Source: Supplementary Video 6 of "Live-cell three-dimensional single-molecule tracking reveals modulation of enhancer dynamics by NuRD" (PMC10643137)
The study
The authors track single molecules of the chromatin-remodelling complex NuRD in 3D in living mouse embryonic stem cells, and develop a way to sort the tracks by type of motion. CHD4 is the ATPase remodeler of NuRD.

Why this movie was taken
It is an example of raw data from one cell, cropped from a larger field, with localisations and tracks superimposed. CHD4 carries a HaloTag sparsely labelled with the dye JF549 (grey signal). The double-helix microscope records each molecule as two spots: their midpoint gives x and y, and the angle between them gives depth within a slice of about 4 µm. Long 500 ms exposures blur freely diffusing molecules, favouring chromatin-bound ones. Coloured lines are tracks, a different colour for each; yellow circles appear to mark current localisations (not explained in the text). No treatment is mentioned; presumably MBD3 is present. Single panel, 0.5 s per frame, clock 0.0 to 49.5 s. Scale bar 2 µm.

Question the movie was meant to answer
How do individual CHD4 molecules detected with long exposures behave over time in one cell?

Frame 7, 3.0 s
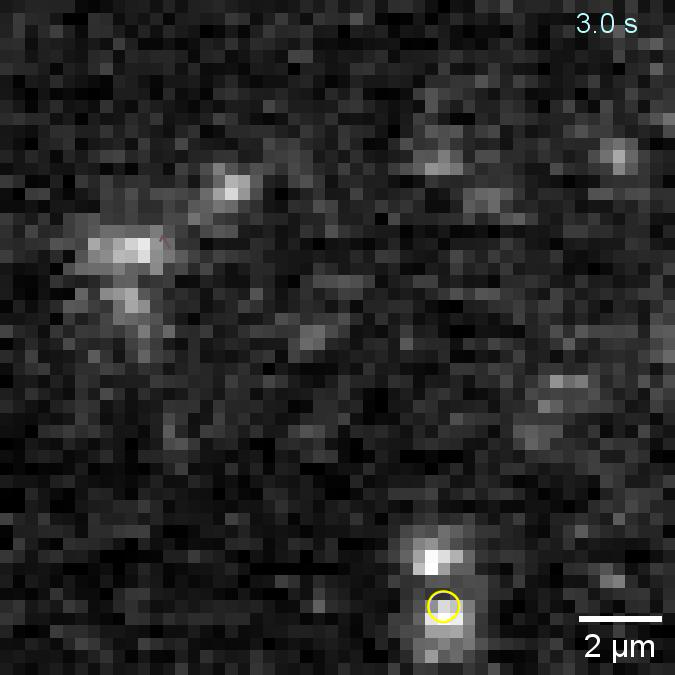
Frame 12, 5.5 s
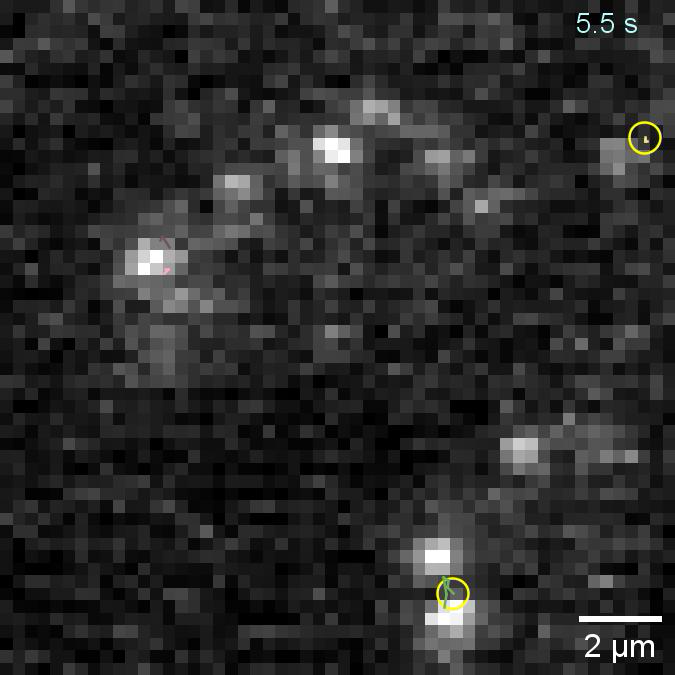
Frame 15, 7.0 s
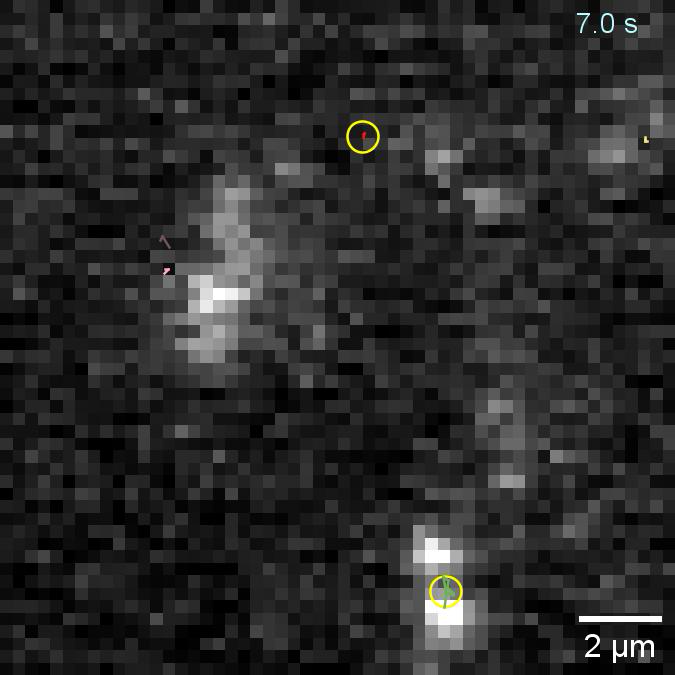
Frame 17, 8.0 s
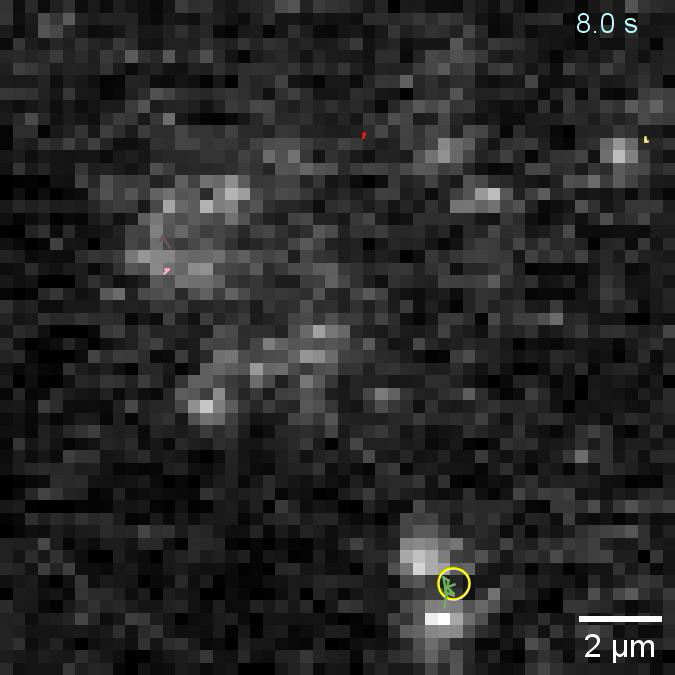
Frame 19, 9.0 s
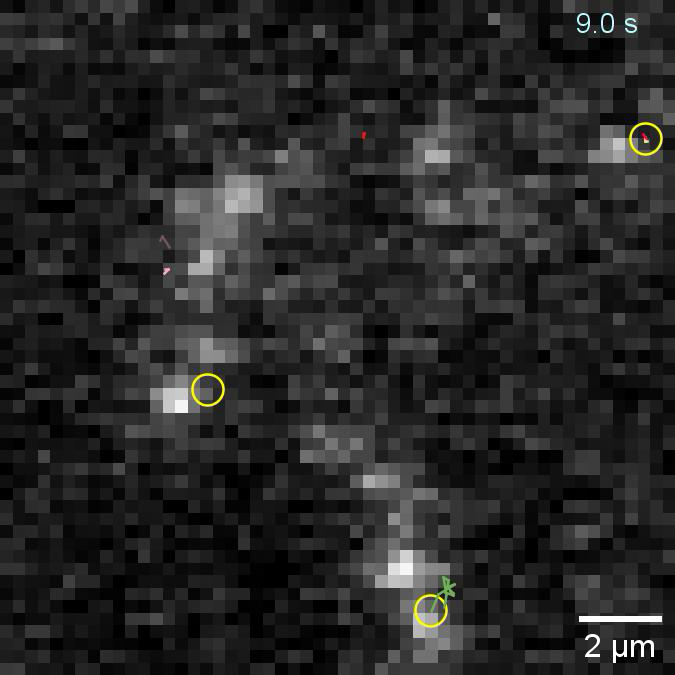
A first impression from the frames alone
One held CHD4 switches from confined jiggling to a roughly 1 µm excursion just before it is lost. Seen: the pair is confined for about 5 s, then leaves its cluster in successive steps of about 0.45 µm, staying compact at nearly constant angle, and vanishes between 10.5 and 11.0 s. The right-edge molecule stays put, so whole-cell drift is unlikely. Inference: the molecule may ride a chromatin segment that became mobile, or release and rebind nearby. Staying compact during each 500 ms exposure favours slow carriage over fast diffusion, but one molecule cannot prove a change of state.

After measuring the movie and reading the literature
Held CHD4 molecule drifts one micrometre before vanishing
One CHD4 molecule in a living stem cell sat nearly still for about four seconds, wandered about one micrometre and then disappeared, which matches the slow-to-fast switching of held molecules that the source paper already describes and counts.

One lower-edge molecule does roughly what the reader saw, but a change of state is not established from this track alone: change-point permutation p is 0.33 on all steps and 0.09 without the arrival steps, and its late direction fits random turns, p 0.14. The decisive tests, namely 3D classification, a co-imaged locus or histone, fixed cells and ATPase-dead CHD4, cannot be run on these files.

Seen: an independent refit holds the midpoint within about 0.26 µm of its mean for raw frames 8-16, then places it 0.30, 0.66, 0.74, 0.70, 1.10 and 1.04 µm away in frames 17-22. The pair stays compact at near-constant angle and is gone at frame 23. Drift and confined jitter are excluded. A second, fast molecule passes in frames 19-22, but allowing for it shifts the fits by at most 0.13 µm. The overlay is printed one frame late.

Corrected: steps are uneven (0.08 to 0.49 µm), and the molecule also arrives moving, with steps of about 0.57, 0.28 and 0.38 µm. The excursion is therefore not special to its end.

By one rule, 3 of 17 tracks of at least 8 frames make such an excursion, one in each of three cells. In Cell 2 the largest excursion comes at the start. In 8 of 15 ended tracks the last three steps are faster than the rest, so these movies give no sign that motion precedes loss. CHD4 tracks average 8 frames, and the authors found loss, measured on MBD3, dominated by bleaching.

The best explanation is ordinary for this study. The paper says individual bound CHD4 molecules switch among slow, F1 and F2 states, plots one in Fig. 3a, and puts 48% of CHD4 trajectories in the class containing all three. Here alpha goes from 0.19 to 1.10 with rising confinement length, while a steady molecule stays low. Against this, D and Lc sit at or beyond the top of the paper's fast range and the quiet phase is looser than its slow state. Release and rebinding, or one slow diffuser, remain possible: a single-D walk gives both features in 0.6% of runs, before allowing for post-hoc choice.

Untested: that the molecule stayed bound, that chromatin carried it, and why. Referees challenged directed motion; the authors say these videos were added to show moving and stationary molecules in one cell. The nearest paper is the source itself; similar switching is published for H2B and steroid receptors (PMC10954219). Nothing new remains.

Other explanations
1. Release and nearby rebinding, or loosely held hopping (about 18%). For: D is above the typical bound fast state and loss follows. Against: the pair is compact at near-constant angle in every exposure, fast molecules in this movie are streaks, and late D is about 0.06 µm²/s against about 1.2 for free CHD4 in Fig. 2c (20 ms exposures). Brief release within a 0.5 s frame cannot be excluded.
2. A single slow diffuser with no state change (about 12%). Under one pooled D, a 6-step net displacement this large occurs in 20% of runs, a quiet run this tight in 9%, both in 0.6%. The track was picked post hoc, so 0.6% overstates the case.
3. Track swap or biased fit from the passing molecule (about 3%). Against: allowing for it moves the fits by at most 0.13 µm, 0.55 µm had been covered by frame 18, before it arrives, and pair intensity does not double.
4. Drift or nuclear motion (about 2%). Fixed features do not move. Local deformation at the nuclear edge is not excluded; the Cell 1 box is mostly one nucleus.
Loss after the excursion is most likely bleaching: mean 500 ms CHD4 track length is 8 ± 1 frames, and the paper calls MBD3 time-lapse loss completely dominated by photobleaching. A count speaks against coupling: the last three steps are faster than the rest in 8 of 15 tracks that end within the movies, as expected by chance.

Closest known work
PMC10643137 (source, opened): nearest. Same protein, cells and exposure; slow-to-fast switching is named, plotted and counted. Left as new: only that this one track makes a larger excursion and is then lost, which has no support as a rule (8 of 15). 
PMC10954219 (opened in passages): histone H2B and steroid receptors switch between two low-mobility chromatin states over seconds; other proteins. 
PMC8352589 (opened in passages): yeast remodelers often transition between bound and free and diffuse more than histones when bound; relevant to rival 1. 
PMC6023872 (abstract only): FRET-enhanced tracking. In the peer-review reply the authors say bound CHD4 moved large distances there while other molecules stayed put; I did not verify this.

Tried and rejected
Overlay artefact: rejected by independent refit. Neighbour bias: rejected by a three-Gaussian refit. Stage drift: rejected. Confined jitter with the frame 8-16 spread: rejected. Directed motion: not supported (p 0.14). Significant change of state in this track: not established (p 0.09-0.33 by permutation). Mobility before loss as a rule: not supported (8 of 15). The first circle linking produced false tracks and was replaced by a stricter ring detector with the paper's 500 nm limit (0.52 µm used) for counts.

